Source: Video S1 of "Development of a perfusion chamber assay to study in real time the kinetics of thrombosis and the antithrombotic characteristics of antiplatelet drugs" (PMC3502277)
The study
The authors draw human blood, anticoagulated with a factor Xa inhibitor, through a glass capillary coated with human type III fibrillar collagen, film platelet deposition by epifluorescence, and test antiplatelet drugs in this assay.

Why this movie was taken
It shows the untreated condition, with no antiplatelet drug, at a wall shear rate of 1500/sec. Platelets are labelled in whole blood with rhodamine 6G. The single panel is a three-dimensional reconstruction, seen obliquely, of the fluorescence on the capillary wall. Colour codes the relative amount of platelet accumulation, from red (low) to white (high) according to the caption; surface height presumably follows the same signal. The camera field is 360 x 270 µm. Images were recorded at 1 per second and perfusion normally lasts 5 min, but the real interval between these 68 frames is not stated. No clock, scale bar or flow arrow is visible in the frames checked.

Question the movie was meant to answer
How does platelet accumulation on the collagen surface behave over time and across the field in untreated blood?

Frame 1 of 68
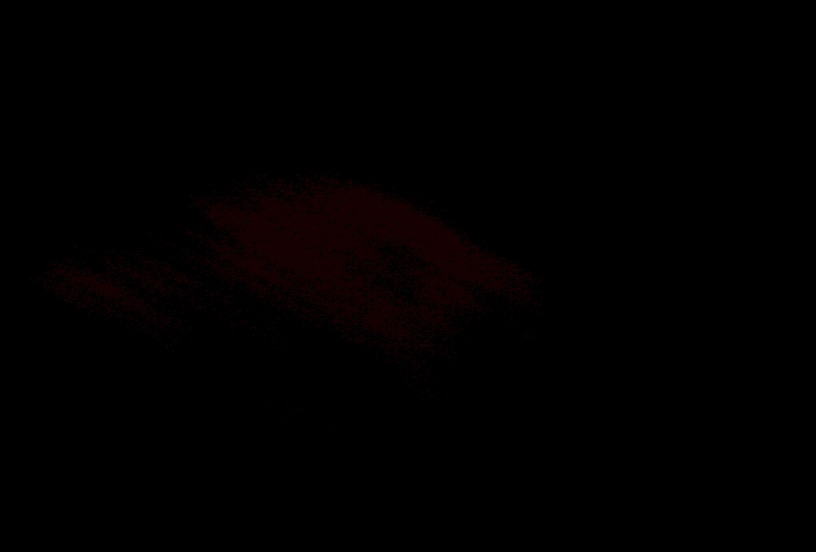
Human blood is flowing over a capillary wall coated with fibrillar type III collagen, the matrix that platelets meet when a vessel is injured. From other work, at high shear von Willebrand factor from the plasma binds the collagen and captures platelets through GPIb, because direct collagen binding is too slow. GPVI and integrin α2β1 then secure adhesion, and GPVI signalling activates the platelets (PMC6600290). They release ADP and thromboxane A2, which switch on αIIbβ3 so that arriving platelets cross-link to those already bound. Red cells, unlabelled here, push platelets toward the wall. The factor Xa inhibitor suppresses thrombin generation while leaving calcium available, so growth should depend mainly on collagen, ADP and thromboxane. With no antiplatelet drug, the movie tests how far this recruitment loop runs and how evenly.

At the start, platelets have built no resolvable thrombi: rhodamine 6G signal sits only at the lowest level of the scale, as a grainy sheet without peaks. The sheet is drawn out into streaks along the long side of the field, as labelled cells blurred by the stream would be, so it is probably mostly passing blood, perhaps with uneven lighting or a few first-adherent platelets. Discrete spots that persist and grow would identify true adhesion.

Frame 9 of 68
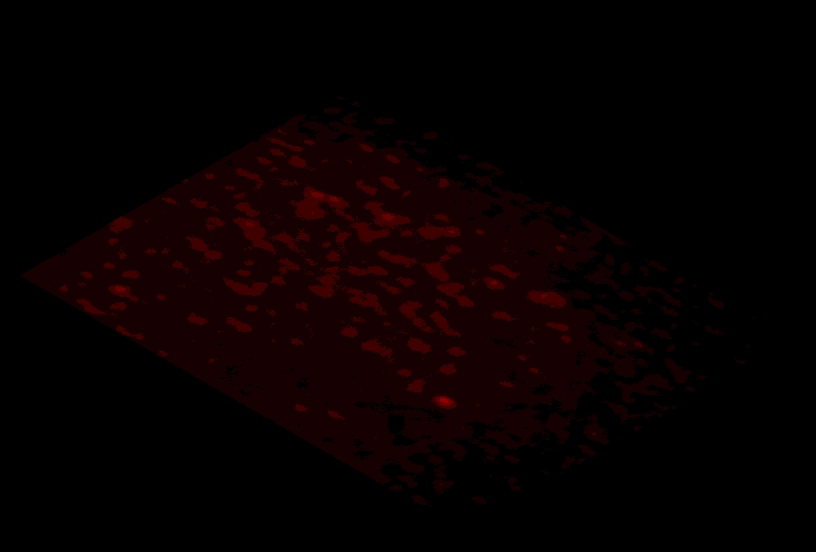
Platelets have now stuck to the collagen at many separate sites and begun to build on one another. About 80 to 90 discrete rhodamine 6G spots appear across the field; the brightest keep their positions and enlarge while new ones fill in between, which is the test for true adhesion set earlier. Their typical length is roughly ten micrometres, too large for single platelets, so many are probably small aggregates. That fits collagen-activated platelets recruiting neighbours through ADP, thromboxane and αIIbβ3, although optical blur also widens them. Several are elongated along a similar axis, perhaps following collagen fibres or the flow.

The diffuse sheet beneath them is not a platelet layer: it expanded, then dropped abruptly and broke up to expose patches, before returning. Midway through the drop, one straight-edged block had gone dark while the rest had not, so the drop came from the recording or its rendering and is not platelet loss. The sheet itself is more likely background from flowing labelled blood or lighting. Because its return lifts spots over the display's thresholds, the late surge in spot number overstates the rate of deposition. The weaker signal toward the field's far end could likewise reflect uneven lighting.

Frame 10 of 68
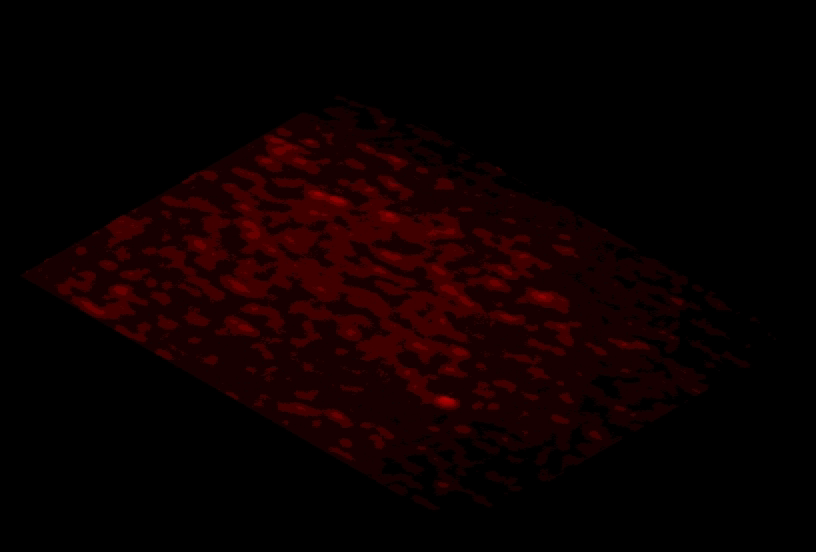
Platelets are still bound at the sites they had already seeded, and those aggregates are probably thickening. The paired peaks and several elongated deposits stay in place but reach higher rhodamine 6G levels. Holding position against this shear implies firm adhesion, and enlargement at established sites fits newly arriving platelets binding to activated ones through αIIbβ3, with fibrinogen or von Willebrand factor as the bridge.

Between the peaks, low signal now joins many spots into a branching network, most densely in the middle of the field. Platelets may be filling the collagen between aggregates, but true fusion is not established: the faint sheet also spread toward the far end in the same single step, so a field-wide rise in background could push neighbouring halos over one display threshold together. The same rise could account for part of the gain at the peaks. If the bridges persist when the background next falls, they are deposited platelets.

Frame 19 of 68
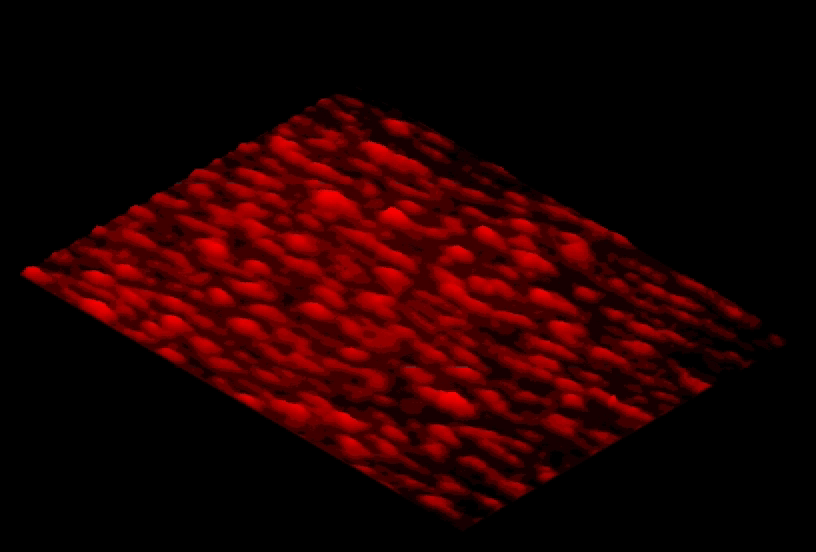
Platelets are now piling onto the aggregates they seeded, turning scattered spots into a dense field of well over a hundred small thrombi. The brightest deposits kept their positions while their rhodamine 6G signal rose and broadened. The field brightens in uneven jumps with near-pauses between them, too uneven to be read as a changing capture rate, since background or frame timing may set the rhythm. Peaks climbed several times more than the deepest gaps, some of which stayed near the lowest level, so a field-wide background rise cannot explain the pattern. Local growth fits activated platelets releasing ADP and thromboxane A2, which switch on αIIbβ3 in passing platelets.

Some neighbouring thrombi probably join at their bases, especially mid-field, but dark gaps persist and fusion remains unproven. The far end now carries many deposits, so its collagen does support adhesion, and its lag behind the rest has narrowed, even if dimmer lighting still understates it. Thrombi have become more strongly elongated along the long side of the field, an alignment that remains once the viewing angle is allowed for. Platelets may be captured in their lee, or aligned collagen may guide them. No large thrombus visibly breaks away.

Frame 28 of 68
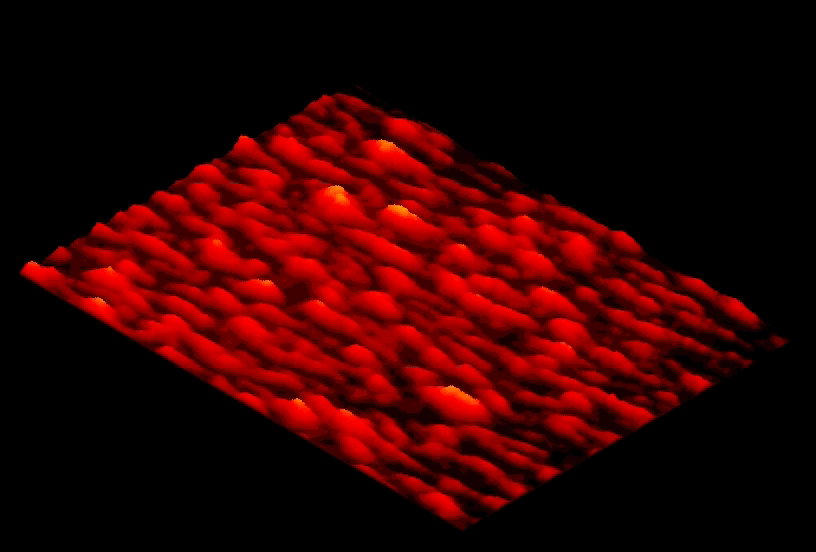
Platelets are now adding mainly to thrombi that already exist, so growth has shifted from seeding new sites to building up old ones. The deposits that led earlier still lead: a few of them reach the next rhodamine 6G level first, and roughly ten have done so by the end, with the rise continuing throughout. Their bases widen as their peaks climb, which fits added platelets better than brighter staining alone.

This head start is probably self-reinforcing. A larger aggregate offers more activated αIIbβ3 and releases more ADP and thromboxane A2, and as it protrudes it meets more passing platelets. Richer collagen beneath the leaders could also explain it.

Several neighbouring thrombi now form near-continuous ridges along the shared axis, but narrow low-signal gaps persist between ridges, so the platelet layer is not uniform. The far end thickens too, though it still lags. No large thrombus is lost, so attachment appears to be holding against the shear.

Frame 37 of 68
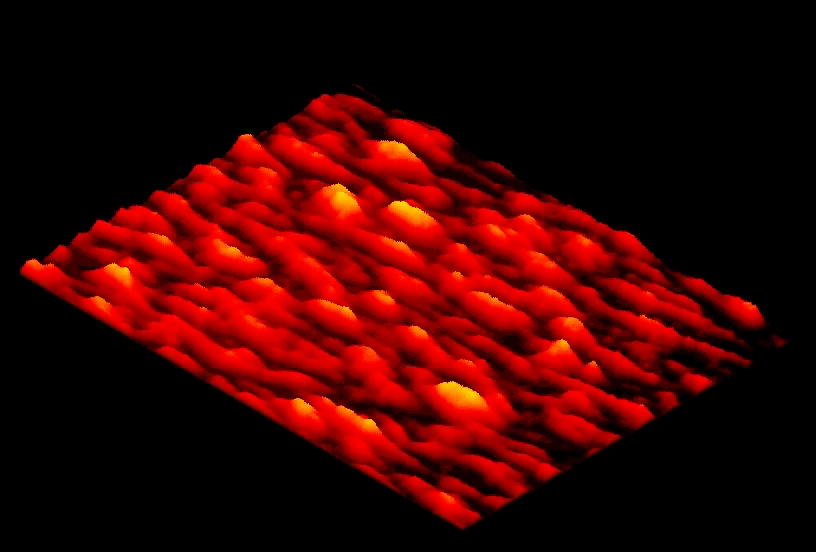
Platelets are now building up many thrombi at once, while the early leaders still gain the most. Sites reaching the level that roughly ten had reached before now number about two to three times as many. They were crossed one after another as the rise continued, mostly on deposits already in place. The leaders still carry the strongest rhodamine 6G signal, and their high-signal caps have widened along the shared axis.

The highest deposits add about four times as much signal as the gaps and more than twice as much as ground of middling height. That fits a head start that feeds itself, with each large thrombus offering more activated αIIbβ3 and more ADP and thromboxane A2, though followers grow well too, so flowing blood evidently supplies enough platelets for many. Some rank does change, as one deposit toward the dim end sharpened from a faint tip into a prominent peak.

New platelets are not added evenly around each thrombus: the flank facing the dim end gains roughly twice as much as the opposite flank, so the thrombi lengthen in one direction. Many neighbours join, leaving about a quarter fewer separate peaks, yet some gaps stay near the lowest level, so coverage remains uneven. No large thrombus visibly detaches, and growth shows no plateau.

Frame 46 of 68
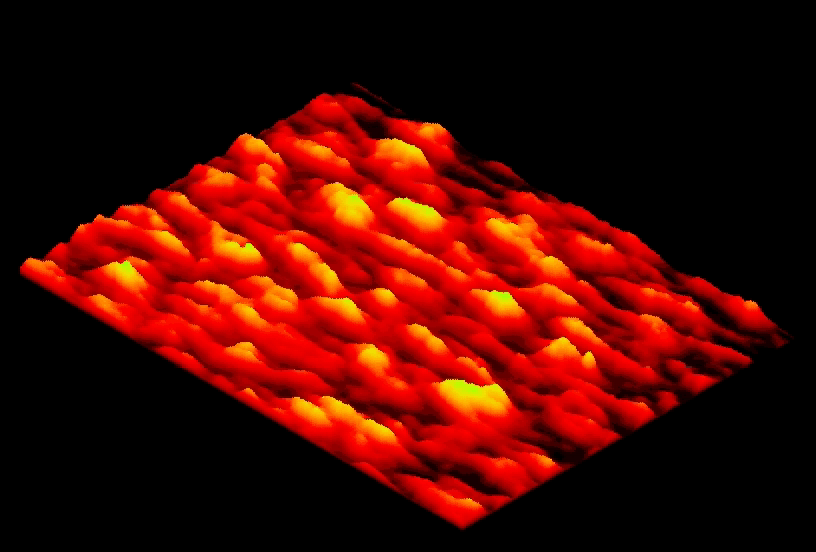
Platelets are still joining thrombi across the field, with no sign that growth is saturating. Many more deposits now have broad, strong rhodamine 6G caps, and several exceed any level seen before. Most are earlier leaders, but one mid-field follower climbed steadily to join them, so rank is not fixed. Peaks gain more than twice as much as gaps, so rising background cannot explain the pattern. The gaps are nevertheless filling: spots near the lowest level are now only a small minority, through new platelets or through glow from the taller thrombi beside them, which epifluorescence cannot separate.

The large thrombus nearest the viewer grew lopsidedly: a low shoulder appeared at its end facing the dim region, then rose into a second hump continuous with the first. Flanks facing that end also gain more on other thrombi, so platelets are probably collecting in the lee of what is already bound, if flow runs that way; a merging neighbour could also contribute here.

A couple of minor mid-field peaks flattened, perhaps through local platelet loss or rearrangement, but no large thrombus detaches. Attachment and recruitment still outpace removal by shear.

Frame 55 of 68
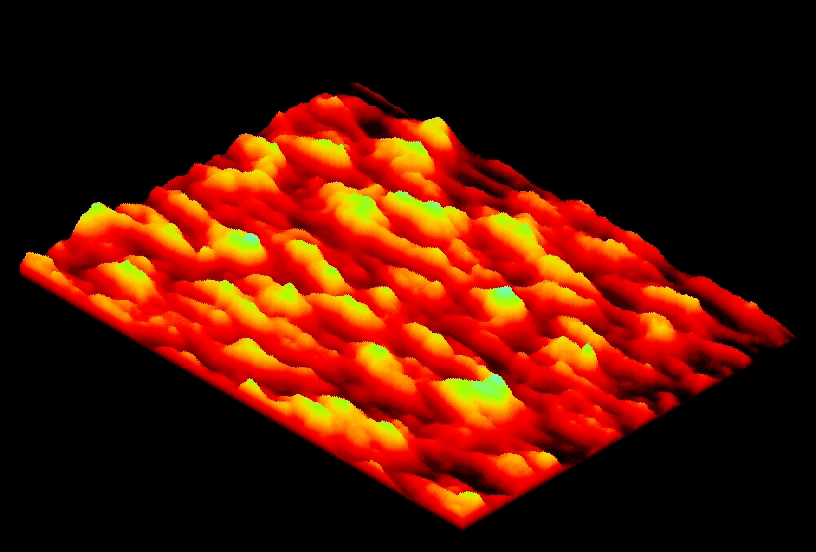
Platelets are still thickening the established thrombi without a plateau, and thrombi are growing lopsidedly toward the dim end of the shared axis. The late hump on the large thrombus nearest the viewer has overtaken its original peak, and several mid-field and far-side thrombi extend their strongest rhodamine 6G signal toward that end while their bases stay put. Across the leading thrombi, flanks facing the dim end gain about twice as much as the opposite flanks. This repeated bias favours flow-guided capture over chance merging. In other work, decelerating flow behind an obstacle or thrombus promotes platelet aggregation in its lee (PMC6763557). The dim end is probably downstream, because in the study's two drug-treated recordings thrombi slide toward the same end as they break up, assuming all were mounted alike.

At least three leaders have reached a new maximum. Rank still changes: a modest mound near the near-side edge climbed rapidly to rival many earlier leaders, and another at the end opposite the dim region began a steep rise. Lagging far-end deposits also built up, although a minor peak at the far corner flattened.

A few dark gaps survive between merging ridges, so accumulation remains patchy, but most low ground has brightened. No large thrombus visibly detaches, so recruitment continues to exceed any loss to shear.

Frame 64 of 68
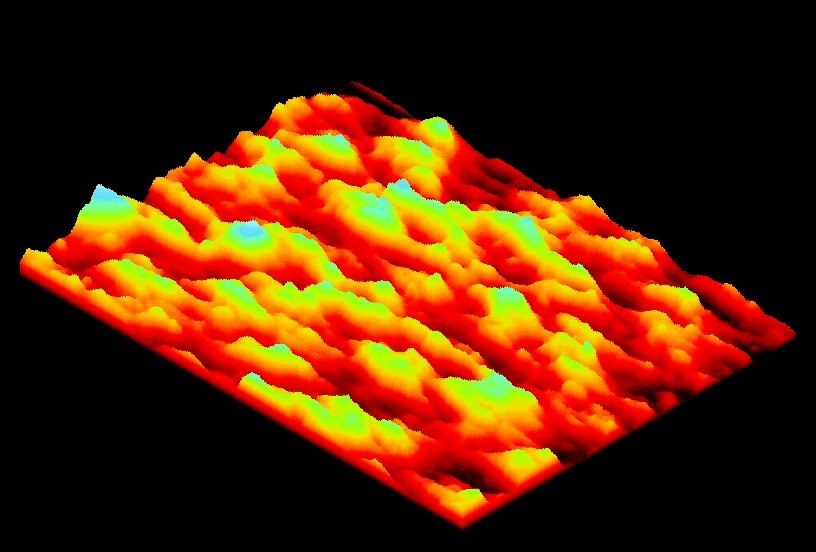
Platelets are now both heightening thrombi and filling in their flanks, so separate mounds are becoming continuous ridges. Two thrombi at the end opposite the dim far end reach the highest rhodamine 6G level so far, while the large thrombus nearest the viewer and a mid-field leader hardly rise at their peaks but broaden below. Probably those tops, exposed to stronger drag, now retain fewer newcomers, whereas activated sides still capture them through αIIbβ3; a local platelet supply limit could do the same.

Around the sharp peak in the lagging far region, a new lobe appears and thickens, showing that late recruitment continues there. Flanks facing the dim end still gain most on average, as lee-side capture would predict. The near-edge ridge is an exception that strengthens at both ends as it joins a formerly isolated tip, so merging also shapes individual thrombi.

Low ground is filling as well: few places remain near the lowest level, although glow from taller neighbours may add to them. Steps that lift many sites together may exaggerate the pace. Overall accumulation shows no plateau, and no large thrombus visibly detaches.

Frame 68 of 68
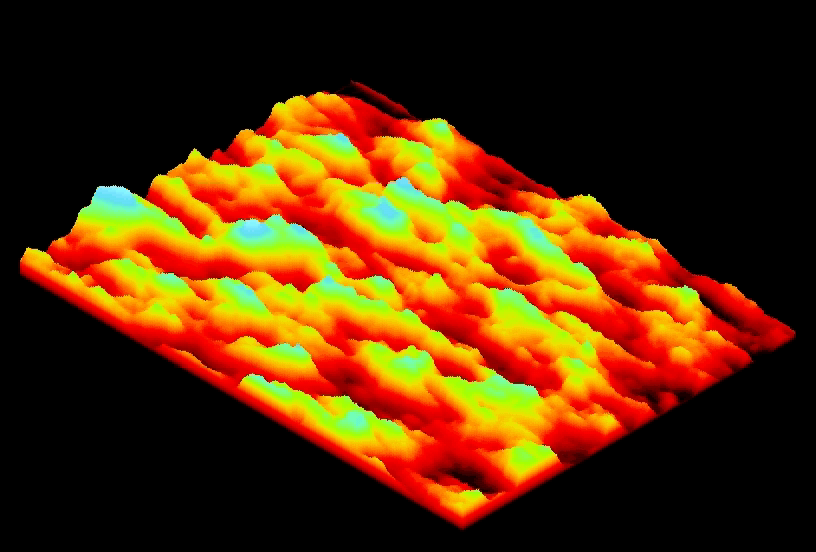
Platelets are still accumulating as the movie ends, but thrombi now mostly lengthen and merge while some summits stop rising. The tall leader at the end opposite the dim region widens from a sharp peak into a broad cap, and its neighbour fuses with a second hump. The large thrombus nearest the viewer loses a little height at its former summit while a lobe on its dim-end side keeps climbing, so its highest point shifts about 20 µm that way. A mid-field leader likewise sags at its peak as it extends. Platelets at exposed tops may be shed or dragged along, while others are captured behind.

Strong rhodamine 6G signal extends toward the dim end on several of these thrombi and along the far-side ridge. Lee-side capture or drag on loosely bound outer platelets would fit if, as seems likely, flow runs that way.

Over the whole movie, untreated platelets seeded many sites, thickened them with leaders gaining most, and joined them into ridges, roughly halving the number of separate peaks. Low troughs still divide the ridges, but most early gaps have gained signal. No large thrombus visibly detached, and overall accumulation reached no plateau.

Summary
In flowing blood at this shear, other work shows that von Willebrand factor on collagen snags platelets through GPIb. Collagen then activates them through GPVI, and released ADP and thromboxane A2 switch on αIIbβ3 so that later platelets bind earlier ones. The movie shows only the resulting accumulation. At frame 1 no thrombi were resolvable. By frames 9–10 platelets held discrete, persistent sites, many probably already small aggregates. Through frame 19 these became a dense field of well over a hundred small thrombi, and by frame 28 platelets mostly built on existing deposits. Around frame 37 many followers reached levels first attained by a few leaders, although leaders still gained most. From about frame 37 onward thrombi merged into ridges, halving the number of separate peaks, and lengthened toward one end; from frame 64 some summits stalled. No large thrombus visibly detached. Frame intervals are unstated; if 68 frames span the usual five minutes, each step is roughly 4.5 seconds, but that is a guess.

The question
Untreated platelets accumulated progressively, without an overall plateau by frame 68; if anything, displayed signal rose faster over the last dozen frames. Accumulation was patchy: thrombi arose at many sites, thickened, then joined into ridges separated by lower troughs. The field's far end lagged most at first (about two-thirds of the rest at frame 10), partly caught up by frame 28, then held a nearly steady ratio just below the rest, as dimmer lighting could produce. Exact kinetics remain unresolved, because the interval is unknown and field-wide steps exaggerate some rises, notably at frames 10, 12 and 15. Surface height is fluorescence, not measured thickness. The study's companion movies add the comparison: with P2Y12 antagonism, or aspirin plus a P2Y12 blocker, thrombi formed but signal peaked near frames 26 and 41, then fell as thrombi broke up, never leaving the low part of the scale. Sustained growth therefore probably needs continued P2Y12 signalling, consistent with other work in which blocking P2Y12 made thrombi on collagen smaller and more prone to embolize (PMC2853564).

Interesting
First, thrombi grow in one direction. They elongate along the long side of the field even after correcting for the view, and flanks facing the dim end gain roughly twice as much as the opposite flanks, so the whole pattern creeps that way by something like 10–20 µm. I am confident of the direction, less of its cause. The dim end is probably downstream, because drug-treated thrombi slide the same way as they break up; lee-side capture or drag on loosely bound platelets would both fit. Known flow direction, flow reversal and tracking of sparsely labelled platelets would separate these.

Second, the large thrombus nearest the viewer stopped rising at its summit and dipped slightly while a lobe on its dim-end side overtook it (frames 62–68). Exposed outer platelets may be shed or moved along as drag rises. I am confident of the shift, less of the cause. Confocal tracking, with P-selectin marking activation, would test it.

Third, most early low-signal gaps filled: places still near the lowest level fell from about 4% of the field at frame 37 to a trace by frame 68, leaving troughs rather than bare ground. Platelets may be spreading into them, or taller thrombi may cast out-of-focus light over them and hide bare collagen behind them. I am confident that the gaps brightened, not that they became covered. Confocal sections with collagen mapped before perfusion would settle it.

